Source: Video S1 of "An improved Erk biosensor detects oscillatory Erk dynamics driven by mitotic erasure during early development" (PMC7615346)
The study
The authors use kinase translocation reporters to follow Erk signalling in living zebrafish and Drosophila embryos, and test how specifically the reporters respond to Erk.

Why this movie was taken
It belongs to the first test of an existing reporter line, ubiP:Erk-KTR-Clover, in the zebrafish blastula. All cells should express Erk-KTR fused to the green fluorescent protein Clover, shown here in grey. The reporter is designed to sit in the nucleus when Erk is inactive and to move to the cytoplasm when Erk phosphorylates it, so a dark nucleus in a brighter cell is read as high activity. Single panel, one whole embryo; the related figure uses an animal-lateral view and covers about 3.3 to 6.0 h post fertilization, but the exact starting stage of the movie is not stated. No treatment is mentioned. The printed clock runs from 0 to 182 min over 92 frames, about 2 min apart. No scale bar.

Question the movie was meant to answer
Where and when is the reporter nuclear or cytoplasmic across the embryo, and does this match the Erk activity pattern known from phospho-Erk staining?

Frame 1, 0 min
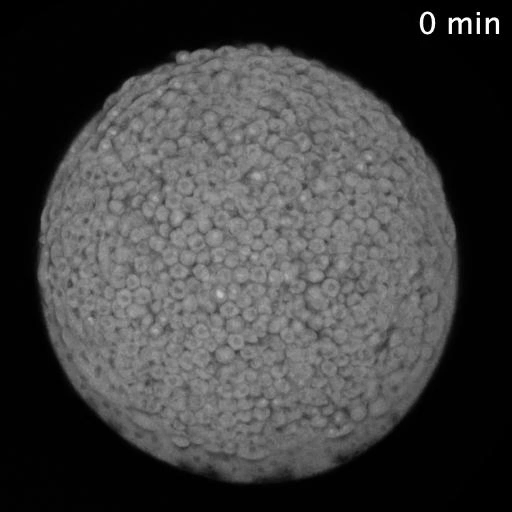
This is a zebrafish blastula: a mound of rounded, loosely packed deep cells under a thin enveloping layer, sitting on one large yolk cell. The blastoderm margin meets the yolk toward the lower edge, where packed cells give way to a smoother surface, probably yolk cell with its syncytial layer. Nodal and Fgf signals arise at this margin. In phospho-Erk staining from other work, Erk activity begins there in the late blastula, first dorsally, and then extends around the margin, while animal cells stay largely inactive.

Erk-KTR-Clover should turn that pattern into location: phosphorylation by Erk masks its nuclear import signal and favours export, so active cells have dark nuclei. A faithful reporter would therefore be nuclear in animal cells and cytoplasmic near the margin.

The embryo does not clearly show that division now. Many cells are rings, with a darker nucleus inside brighter cytoplasm, and they are scattered well away from the margin; others look evenly filled, and only a few hold a bright spot. Even filling could mean balanced transport, mitotic nuclear envelope breakdown, or a focal plane missing the nucleus. The widespread rings suggest either broad Erk activity or export driven by something else, perhaps a cell-cycle kinase; one frame cannot separate these.

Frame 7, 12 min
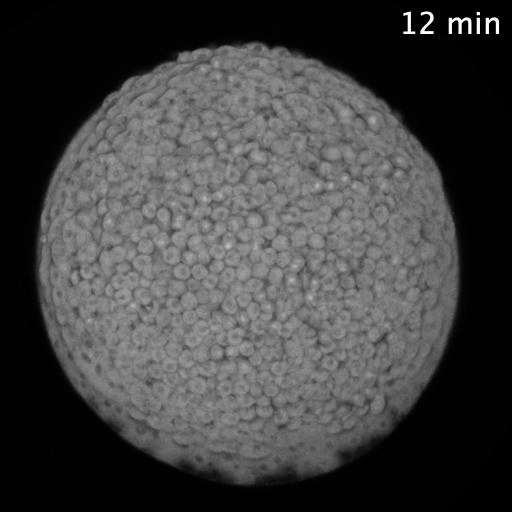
Individual blastoderm cells move the reporter into their nuclei briefly and at different times, while the embryo as a whole shows no stable nuclear or cytoplasmic territory. The brightest compact nuclear signal at the start is gone by 2 min, and others appear elsewhere and fade within a few minutes. By 12 min small groups are lit well away from the margin, some as close neighbours, while ring-shaped cells with dark nuclei persist among them.

This brief, patchy turnover fits a cell-cycle input better than a lasting signalling gradient, and two moments of the cycle may contribute. One flank cell has a dark nucleus until 4 min, flashes at 6 min and is evenly filled by 8 min, as if its nuclear envelope were opening for mitosis. Dimmer close pairs are probably sisters that import reporter after division, before kinase activity rises again. In other cells, Cdk1 can phosphorylate Erk-KTR; cells moving through focus or pulses of Erk activity remain possible.

Near the yolk, more dark nuclei stand out in the smooth layer, probably yolk syncytial or enveloping-layer nuclei excluding the reporter. Similar exclusion far from the margin means this is not specific evidence of marginal Erk activity.

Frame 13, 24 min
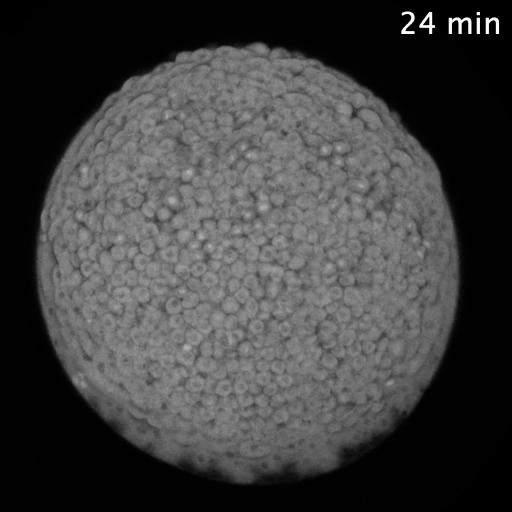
Small neighbourhoods of blastoderm cells take turns importing the reporter, still with no lasting territory. At 14 min the lit nuclei cluster in the middle of the exposed blastoderm. Most of those have dimmed by 20 min, and by 24 min others are lit, mainly nearer the animal side, several as close neighbours, including a group that stays lit for about 4 min.

Neighbours lighting together fits loosely synchronised cell cycles: in zebrafish blastulae, nearby cells share a recent lineage and divide at similar times until synchrony decays. Many probably import reporter in a short low-kinase window after mitosis. The single very bright nucleus at 20 min behaves differently: its cell is a ring with a dark nucleus until 18 min, flashes in one frame, and is evenly filled from 22 min. That order suggests entry into mitosis, with reporter entering the nucleus just before or as the envelope opens, although movement through focus could mimic a single flash.

The animal-side bias at 24 min is not yet an Erk pattern, because ring-shaped cells remain among the lit ones. The margin has not visibly advanced over the yolk, and its dark nuclei persist.

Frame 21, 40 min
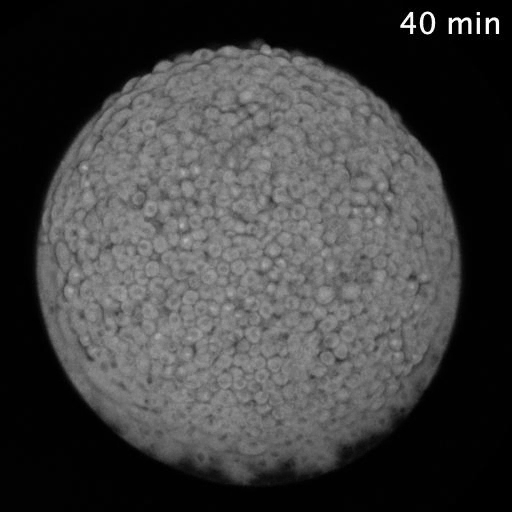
Reporter import passes from one group of blastoderm cells to another, so the animal-side bias at 24 min was temporary. Import on the animal side is strongest at about 28 to 30 min and almost gone by 40 min. Over the same time lit nuclei become commoner further toward the margin, most clearly at 36 to 38 min. The total hardly falls while this happens, about 20 to 25 bright nuclei from 28 to 38 min, so import moves across the blastoderm and is still present at 40 min.

An animal-to-marginal shift is what a loosely synchronised division wave would give: in other zebrafish blastulae, mitoses often sweep outward from the animal pole. One cell ties import to division here. The cell that flashed at 20 min stays evenly filled to about 28 min, appears as two cells by about 32 min, and shows two lit nuclei at 36 to 38 min. Local Erk dips are still possible elsewhere, but would have to travel and recover within minutes.

Ring-shaped cells with dark nuclei remain far from the margin. The margin itself has not clearly advanced, and no stable Erk-like territory has formed.

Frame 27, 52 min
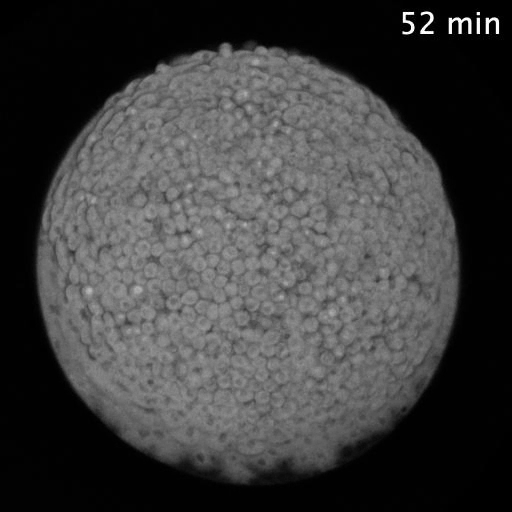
The blastoderm cells are now less in step, and fewer light up together than before. The pair of lit nuclei in the middle of the blastoderm at 40 min dims by about 44 min, while another nearby stays lit from 42 to 48 min. Import on the animal side, nearly absent at 40 min, picks up again at 50 to 52 min, roughly 22 to 24 min after its last peak. By 52 min lit nuclei are scattered from the animal region to both flanks.

A return at that interval fits another, looser round of divisions. In other zebrafish embryos, division waves become chaotic local patterns around cycles 10 to 11 as synchrony is lost (PMC13680386). The very bright single-frame signals are probably not newly re-formed nuclei: one on a flank at 52 min appears in a cell that showed a nucleus darker than its cytoplasm minutes earlier, and the one toward the animal side at 50 min leaves an evenly filled cell at 52 min. Both fit entry into mitosis, whereas the longer, dimmer pairs fit exit from it.

Ring-shaped cells persist in the middle blastoderm as well as near the margin, which has not clearly advanced. The reporter still does not single out a marginal Erk domain.

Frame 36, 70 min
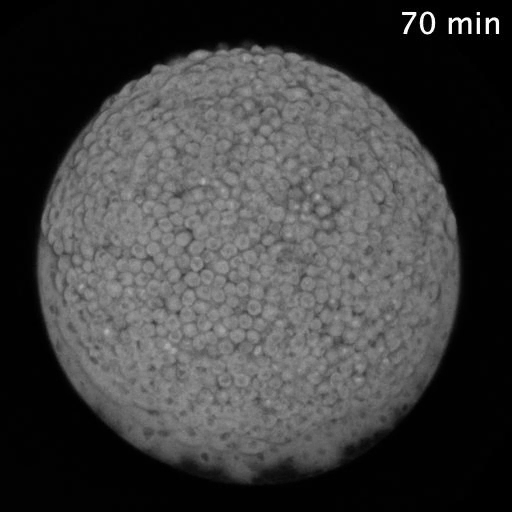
Blastoderm cells first import the reporter in one more broad round, and then exclusion becomes the usual state. From 54 to 60 min about 20 to 24 nuclei are brightly lit across the middle and more marginal blastoderm, compared with about 14 to 17 in the preceding minutes. By 70 min only about 8 remain, while clear rings with darker nuclei occupy much of the middle blastoderm. If import follows mitosis, this is a loose round of divisions followed by a shared interphase. Broadly rising Erk activity could also produce rings, but they are not confined to the margin.

Two touching bright patches in the middle blastoderm show only at 64 min. They lie across the boundary between deep cells that look the same at 62 and 66 min, so they probably belong to a cell above them, perhaps a dividing enveloping-layer cell, and not to sister nuclei of the deep cells. A loosely packed patch toward the animal side shows small lit nuclei at 56 to 58 min and again at 68 to 70 min. These are probably different cells, or deeper ones exposed through gaps, since the patch is dimmer between.

The margin has not clearly advanced, so epiboly movement is still not evident.

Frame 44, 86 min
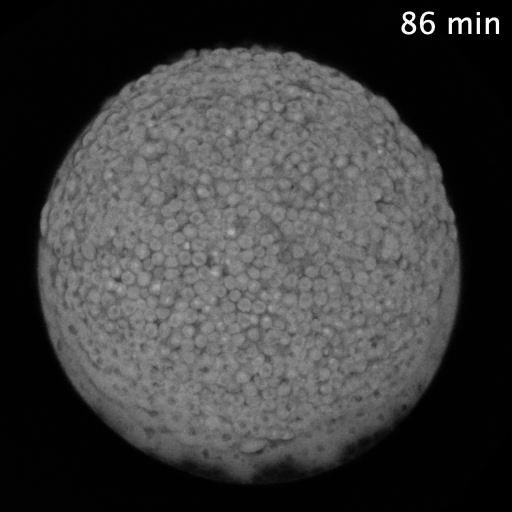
A surface cell at the blastoderm margin now divides in view and shows how import is timed. It holds a dark nucleus at 70 min, flashes at 72 min, and is evenly filled from 74 to 82 min. It then lengthens and splits, and at 86 min two lit nuclei sit in its two halves. The reporter therefore enters the nucleus twice: briefly before division, probably at mitotic entry, and again in the daughters. A neighbouring marginal cell loses its dark nucleus and flashes at 76 min, and is still evenly filled at 86 min.

Across the blastoderm, import falls to a low point, with only about 7 to 13 bright nuclei from 70 to 80 min, then picks up at about 82 min as a loose group in the middle blastoderm and others toward the flank and animal side. Import appears to be set cell by cell: what looks like one cell stays a ring with a dark nucleus from 70 to 86 min, while nuclei almost touching it light up. A shared Erk ligand would not easily separate such close neighbours, but different cell-cycle phases would.

The margin has not clearly advanced, and dark nuclei still show both there and far from it.

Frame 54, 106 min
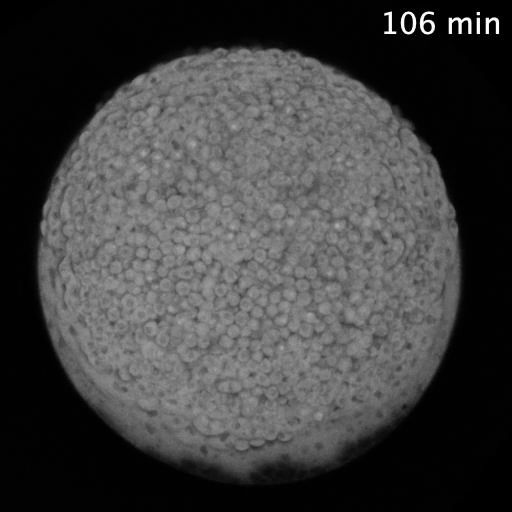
Marginal surface cells complete divisions in view, and the reporter's cycle can be followed through them. The pair born by 86 min keeps lit nuclei to 88 min and loses them by 90 min. Its neighbour, evenly filled until 88 min, pinches at 90 to 92 min; a daughter nucleus is lit at 94 min, and both daughters have lost it by 98 to 100 min. Four rounded daughters now bulge in a row over the yolk. Import straight after division, followed by export within about 4 to 6 min, is what a rise in a cell-cycle kinase would give, although this movie does not identify the kinase.

Elsewhere, the middle-blastoderm nuclei that were lit at 86 min have mostly dimmed by 90 min. Small sets follow, a few toward the animal side at 90 to 92 min, several on one flank at 100 min, a single very bright nucleus there at 102 min, then scattered animal-side nuclei by 106 min. These are probably small groups of cells dividing independently.

Between pulses, exclusion is the resting state, with ring-shaped cells in the middle blastoderm and dark nuclei on both flanks, near the yolk and at the animal edge. An Erk signal from the margin should spare the animal cells, so this breadth points to another input, though widespread Erk activity is not ruled out. The margin still has not clearly advanced.

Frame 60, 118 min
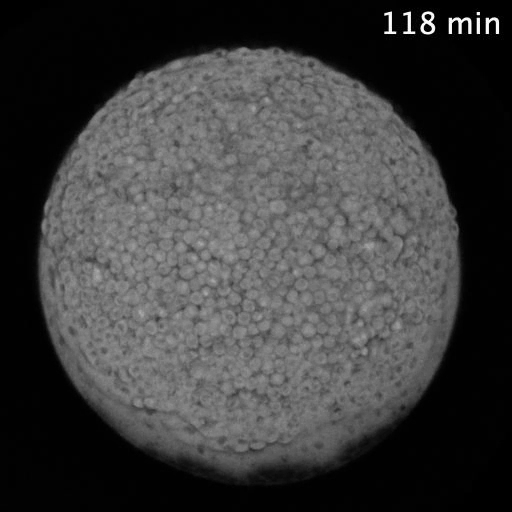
Blastoderm cells keep moving the reporter into their nuclei in short, local pulses, now in both the middle blastoderm and the flanks. A touching bright pair in the middle blastoderm shows only at 108 min and lies across deep cells that look the same at 106 and 110 min, so it probably belongs to an enveloping-layer cell above them. At 114 min two nearby but separate nuclei are lit. One is a single-frame flash in a cell that is evenly filled by 116 min, which fits entry into mitosis; the other is dimmer, lit already at 112 min and still faintly at 116 min, which fits a nucleus re-formed after division.

One flank patch nearer the margin differs slightly: loosely packed cells there show small bright spots from about 114 to 118 min. They may be successive divisions, or deeper cells exposed through widened gaps. If these are lit nuclei, they run against a uniformly Erk-active margin, though Erk need not yet be active all around it.

Dark nuclei remain at the animal edge and near the yolk, so exclusion is still widespread. The margin has not clearly advanced.

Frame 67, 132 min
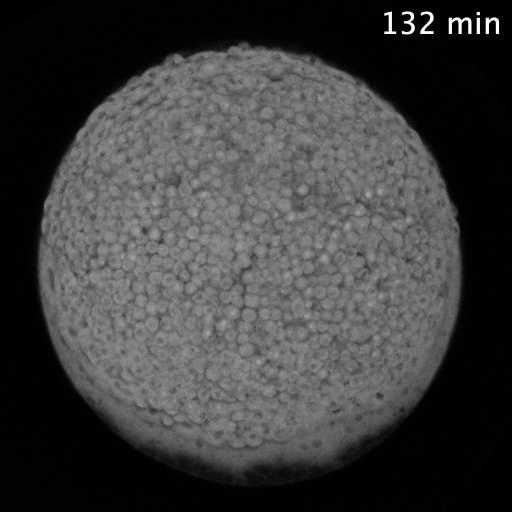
Deep cells and the surface epithelium both show the brief flash that comes before division. Near the animal edge, a broad, elongated signal shows only at 122 min, in a flat cell, probably enveloping layer, that then stays evenly filled. In the middle blastoderm, a cell whose nucleus was excluded until about 122 min flashes at 124 min and is rounded and evenly filled from 126 to 132 min, as expected if it has entered mitosis. Two close nuclei nearby, lit at 122 min, fade more gradually over the next few minutes and fit daughters leaving mitosis. On one flank, several nuclei stay lit from about 128 to 132 min, perhaps a small group leaving mitosis together.

By 132 min many middle and animal-side cells look rounded and evenly filled, with fewer clear rings than at 118 min, while rings and dark nuclei remain plain near the margin. Some of these filled cells are probably in mitosis, with no nuclear boundary to hold the reporter. The rest could be the first hint of lower export away from the margin, but rounded deep cells also show more clearly now, so the imaged layer may have shifted. Dark nuclei persist at the animal edge, and the margin has not clearly advanced.

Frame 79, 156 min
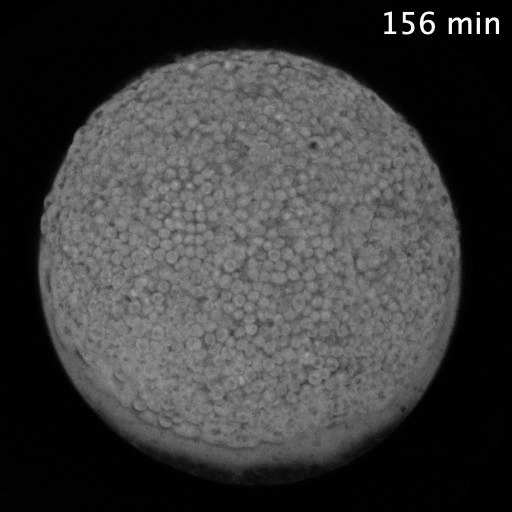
Blastoderm cells import the reporter in a last broad burst, while those on the middle and animal sides still mostly lack clear rings. On one flank, a small cluster is brightest at 140 min and fades by 144 min, when a chain of nuclei lights toward the animal side. About 18 bright nuclei are lit across the blastoderm at 144 min, twice the number at 138 to 140 min, and few remain by 156 min. At the animal edge, a flat surface cell flashes at 134 min, then bulges and stays evenly filled to 146 min, probably an enveloping-layer cell rounding for mitosis.

Even filling has now lasted more than 20 minutes in the middle blastoderm, longer than the 8 to 10 min it lasts in a dividing cell, which modestly strengthens the idea that export is weaker away from the margin. Yet faint rings remain there as well as near the margin, so there is no sharp Erk boundary, and a shift in the imaged layer is still possible.

In the smooth layer beyond the margin, the few remaining dark nuclei fade where they lie, from about 144 min. They are probably yolk syncytial nuclei sinking deeper or losing their reporter exclusion. The blastoderm's outline has become smoother by 156 min, but its margin has barely moved over the yolk, so this is not clear epiboly.

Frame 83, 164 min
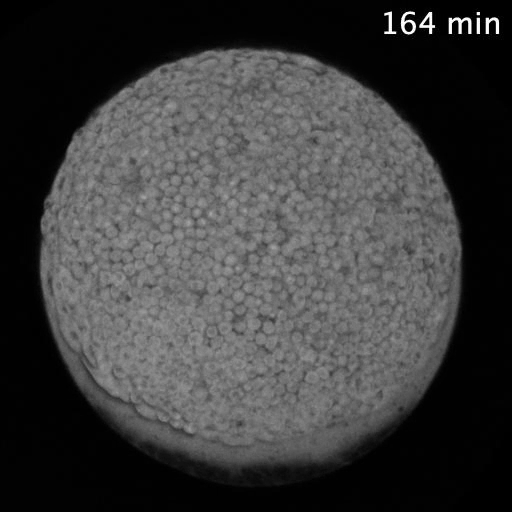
The blastoderm margin changes shape before it moves: on one flank its edge draws into a sharp lip over the yolk. At 156 min only short slits and a few bulging cells mark the boundary; from 158 to 164 min a continuous groove deepens beside them, while the edge hardly moves toward the vegetal pole. Part of this is cell division: a flat marginal cell lengthens into an overhanging flap at 158 to 160 min, and by 164 min several small rounded cells with lit nuclei stand in its place. The rest may be marginal cells packing and thickening, perhaps an early germ ring, or tension in the enveloping layer or yolk cortex. I see no cells internalising.

Behind this lip, a band many cells deep holds small dark nuclei, while middle and animal cells remain mostly evenly filled. This is closer to the expected marginal Erk domain than the earlier scattered rings, but the boundary is gradual, some rings lie beyond it, and the two regions may be imaged at different depths. Large dark nuclei in the yolk layer beyond the lip are now nearly all gone.

Import pulses are few and brief: a close bright group on the flank at 160 min is gone by 162 min, and an animal-side flash at 162 min has faded by 164 min.

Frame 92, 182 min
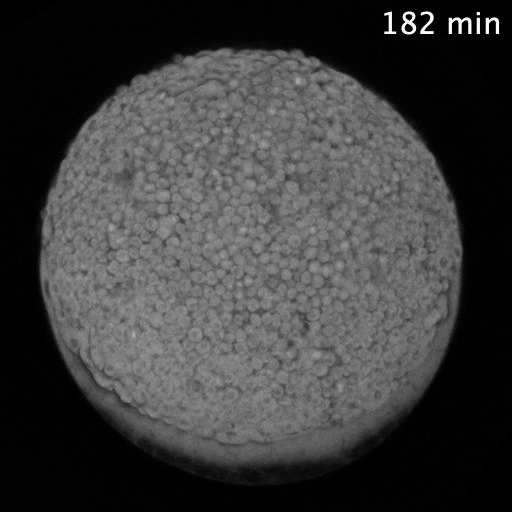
The blastoderm margin now draws into a lip on both flanks: the first groove persists, and by 176 to 182 min a second notched edge stands out on the opposite flank. The small lit nuclei along the first lip have dimmed by about 170 min while the lip remains, so division alone does not explain it, and thickening at two places makes an early germ ring more plausible. Still, the edge has barely moved over the yolk and I see no internalisation. The cells shift together toward the animal side from 164 min, which probably reflects the embryo rolling slightly.

Near the animal edge, an elongated bright signal at 168 min is gone by 170 min, and the flat cell that held it bulges and stays evenly filled to 180 min, so the smoothing I noted at 156 min was not lasting compaction. This is probably an enveloping-layer cell rounding for mitosis. A loose group lights in the middle blastoderm at 170 min and dims by 172 min. At 178 min another cell flashes between a dark nucleus at 176 min and even filling at 180 min, the order expected at mitotic entry.

Rings remain commoner toward the margin and even filling commoner animally, but rings also persist in the middle. The reporter therefore ends with at most a blurred version of the expected Erk pattern, after widespread exclusion that probably reflects another kinase, perhaps Cdk1. This movie alone cannot prove that.

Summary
Blastula cells shuttle Erk-KTR-Clover between nucleus and cytoplasm, and in this embryo the division timing of each cell dominates that traffic. Two marginal surface cells could be followed through division. One holds a dark nucleus, flashes at 72 min, is evenly filled until about 82 min, and splits by 86 min with a lit nucleus in each half; these dim by 90 min. Its neighbour flashes at 76 min, pinches at 90 to 92 min and lights a daughter nucleus at 94 min. Many single-frame flashes elsewhere follow the same order, from excluded to flash to about 8 min of even filling. The early embryo repeats this in loose rounds: import is strongest on the animal side near 0, 28 to 30 and 54 to 56 min, and moves toward the margin between 30 and 38 min. That fits cell cycles losing synchrony at the midblastula transition. Exclusion is common from about 70 to 118 min, with short bursts near 82 and later at 144 to 150 min. From about 132 min, more middle and animal cells are evenly filled while rings are commoner toward the margin. Cells are visibly smaller by the end. The margin forms a lip from 158 min, on both flanks by 182 min, with no clear advance over the yolk.

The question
The movie answers partly. Where and when: nuclear reporter is brief and scattered throughout (0, 40, 86 and 182 min), while cytoplasmic reporter with dark nuclei appears from animal edge to yolk, including at 0 and 86 min. This does not match the known phospho-Erk pattern of an active margin and a largely inactive animal region. The frames at 132 and 182 min come closer, with more rings toward the margin, but the boundary is blurred and animal nuclei are not steadily bright. Import tied to division points to a cell-cycle input, perhaps Cdk1. Without phospho-Erk staining, Erk inhibition or a nuclear marker here, the movie cannot prove which kinase.

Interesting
1. The brightest nuclear flash comes before division, not after it. The reporter may flood in as the nuclear envelope opens, or kinase and export activity may change at mitotic entry. I am confident of the order in the two marginal cells and fairly sure elsewhere, but unsure of the cause. Co-imaging a histone and a nuclear-envelope marker at 15 s intervals would separate these, as would brief Cdk1 inhibition with Mek inhibition as the comparison.

2. Dark nuclei in the smooth layer beside the margin are plain at 40 and 86 min; the last ones fade in place from about 144 min and are nearly all gone by 164 min. Yolk syncytial nuclei are known to spread inward beneath the blastoderm at the onset of epiboly (PMC2873407), or the reporter may have equalised across their envelopes. I am fairly sure of the change, unsure of its cause and of the nuclei's identity. Labelling yolk nuclei by histone injection into the yolk cell would separate these.

3. The marginal lip appears before clear epiboly. Marginal surface cells round up and divide as it forms, but it outlasts their lit nuclei, so an early germ ring or tension in the enveloping layer or yolk cortex may also contribute. I am confident of the lip, not its cause. Membrane-labelled optical sections, laser cuts at the margin and Nodal inhibition would distinguish them.

